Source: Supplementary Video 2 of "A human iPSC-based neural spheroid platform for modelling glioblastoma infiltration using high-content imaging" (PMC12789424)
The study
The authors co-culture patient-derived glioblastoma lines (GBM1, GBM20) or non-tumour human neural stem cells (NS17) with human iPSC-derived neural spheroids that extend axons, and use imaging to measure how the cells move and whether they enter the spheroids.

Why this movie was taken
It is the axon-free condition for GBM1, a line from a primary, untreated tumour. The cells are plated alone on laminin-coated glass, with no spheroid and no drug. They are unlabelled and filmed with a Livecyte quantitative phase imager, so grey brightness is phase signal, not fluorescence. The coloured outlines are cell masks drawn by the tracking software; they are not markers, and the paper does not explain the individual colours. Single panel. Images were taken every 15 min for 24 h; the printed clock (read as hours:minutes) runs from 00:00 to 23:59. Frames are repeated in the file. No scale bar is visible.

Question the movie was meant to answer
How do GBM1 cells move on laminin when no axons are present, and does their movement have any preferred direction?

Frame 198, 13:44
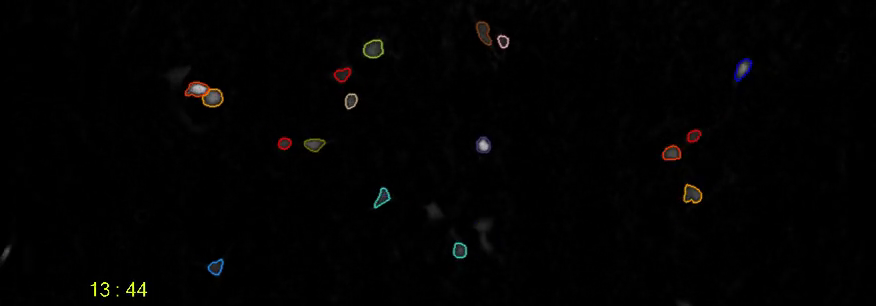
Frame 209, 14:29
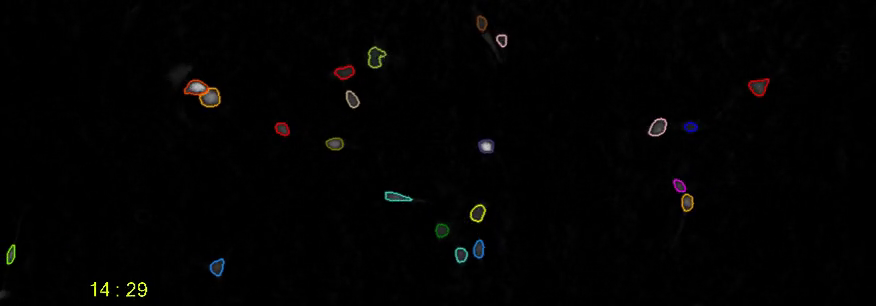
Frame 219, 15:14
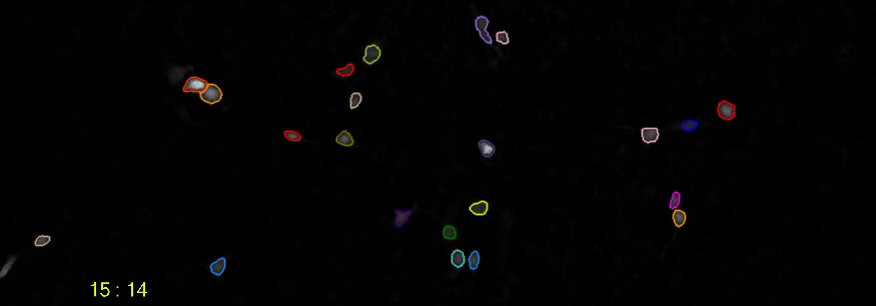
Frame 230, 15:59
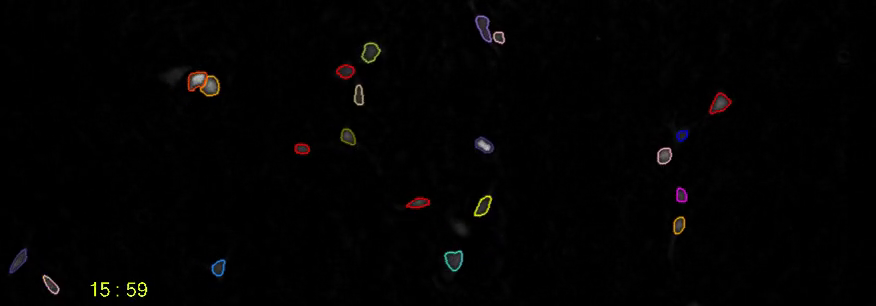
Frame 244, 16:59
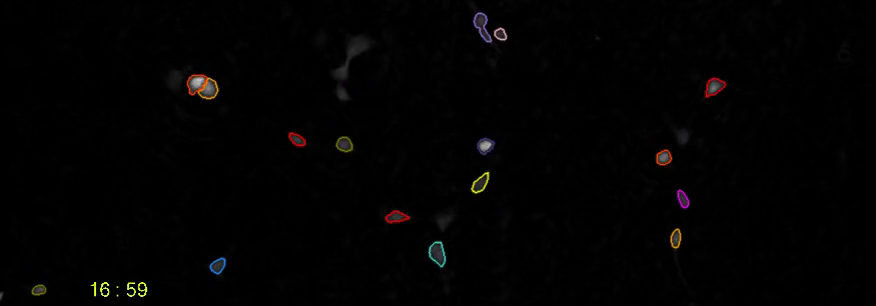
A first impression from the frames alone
Five-hour rounding in which two dense masses appear and close up again. Seen: dry mass concentrates by 12:29 and stays compact until about 17:44. Two masses at 15:29-15:44 become one short bar by 15:59, and the cell then turns broad and lobed without confirmed daughters. Two other cells in the same field go from compaction to two masses in about 45 min. Established: prolonged mitotic arrest can end in slippage or death. Inference: a failed chromosome separation or furrow regression is possible, which would yield a tetraploid or binucleate glioblastoma cell. Partial detachment or early death could look similar.

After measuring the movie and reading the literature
A tumour cell seems to split, then recombines
One glioblastoma cell, out of five seen forming two lumps, stayed rounded for three hours, pinched into two dense lumps across two consecutive images and closed back into one compact body; this may be a failed cell division, but no nucleus or membrane was labelled.

No nucleus, membrane or death marker is present, and displayed brightness is not a dry-mass measure, since a control cell's sum more than doubles on rounding. So chromosome separation, cleavage, ploidy and cause cannot be tested here. What follows concerns one cell.

A GBM1 cell near the middle of this axon-free field rounds up abruptly at 12:29. Three hours later it forms two dense lumps joined by a waist, then closes into a single compact body. The two-lump stage is real: it spans two independent time points, 15:29 and 15:44, is the same in every held copy of the frames, has a clear dip between peaks, and has no neighbour close enough to overlap. By 15:59 the dip has almost gone, and the cell remains one compact body until 17:29.

I inspected five GBM1 two-lump events, three here and two in the with-axons movie. Only this one closed and stayed dense; the other four became two bodies. One of those four also drew closer for a time before separating, so closing alone is not proof of failure.

The first reader's ending needs correcting. The broad lobed shape at 17:59 is a second cell climbing over this one. The compact core persists until about 22:14, so the dense state lasts nearly ten hours, not five. Two cells enter the encounter and two leave by 20:45, with a brief ambiguous three-object frame at 19:45. The cell then flattens beside a third cell, with about one cell's worth of signal, and its nuclei cannot be counted.

An abortive division is the best explanation, at about 50 percent. Against it stand the long compaction afterwards, a rounded core smaller than in both dividing controls, and another cell that stays dense about 18 hours without dividing. A stressed or dying cell, at about 25 percent, would explain these and the late fall in signal; daughters that stayed stuck together get about 20 percent.

The paper uses these movies only for motility and direction. Its text, Figs 2, 3 and 7 and both supplements do not mention failed division. Furrow regression is known in poorly attached fibroblasts, and drug-treated glioblastoma lines become multinucleate. What is left is one possible, unlabelled, undrugged example, not repeated in the five other movies.

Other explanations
1. Completed or nearly completed division with the two daughters pressed together, one partly over the other, about 20%. For: merged body elongated (1.16-1.5), final flat shape has two humps, a Video 1 division closed up briefly, three objects at 19:45. Against: one body for over 1.5 h; one object leaves the encounter; one-cell-sized signal at the end.
2. Stressed or dying, poorly attached cell with a transient bleb or pinching, no mitosis, about 25%. For: dense 9.75 h; small core; upper-left cell dense about 18 h without dividing; summed signal of the cell plus its contact neighbour falls from 18.7k at 22:00 to 10.4-14k at 22:45-24:00, as lysis would also give. Against: two similar masses; no fragments; the cell later elongates, moves and flattens, and flattening alone lowers displayed grey.
3. Neighbour lying over it at 15:29-15:44: excluded.
4. Repeated frames, drift or saturation: excluded.
5. Slippage with no separation at all, or something else: about 5%.

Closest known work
Nearest opened: PMC6702736 (passages): fibroblasts in suspension furrow, stay bilobed, and after re-adhesion some become binucleate by furrow regression; cytochalasin D also causes regression. Same: a split that closes, linked to poor adhesion. Differs: fibroblasts, stained nuclei, imposed detachment.
PMC6246935 (passages opened): Aurora inhibition prolongs mitosis and gives multinucleate, polyploid A172, U-87MG and U-118MG glioblastoma cells. Same: tumour type and possible outcome. Differs: drug, H2B-RFP label.
Not opened, abstracts only: PMC11090133 (late cytokinetic regression in human hepatocytes), PMC12217976 (BLM-deficient cells with DNA bridges abandon cytokinesis), PMC3343085 (telomere dysfunction and cytokinesis failure).
Left as new: only one unlabelled, undrugged GBM1 example; no mechanism. Searches found no report in GBM1, but they match titles and abstracts only.

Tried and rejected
Integrated grey as dry mass: rejected, as it more than doubles on rounding in a control. Two-cell box sum as proof of overlap: steady at 22.9-26.2k from 16:30 to 19:00, but it scatters from 17.6k to 37.5k at 19:15-20:00 as outlines change, so it is weak support only. Counting nuclei after spreading: not possible. Dense-blob screen: it finds the target and the upper and right cells, but also clumps, spheroid edges and persistently dense cells, so it gives no rate. Peak tracking of the right-hand control lost the cell after 18:00, so its timing is by eye. The first crops missed the cell.

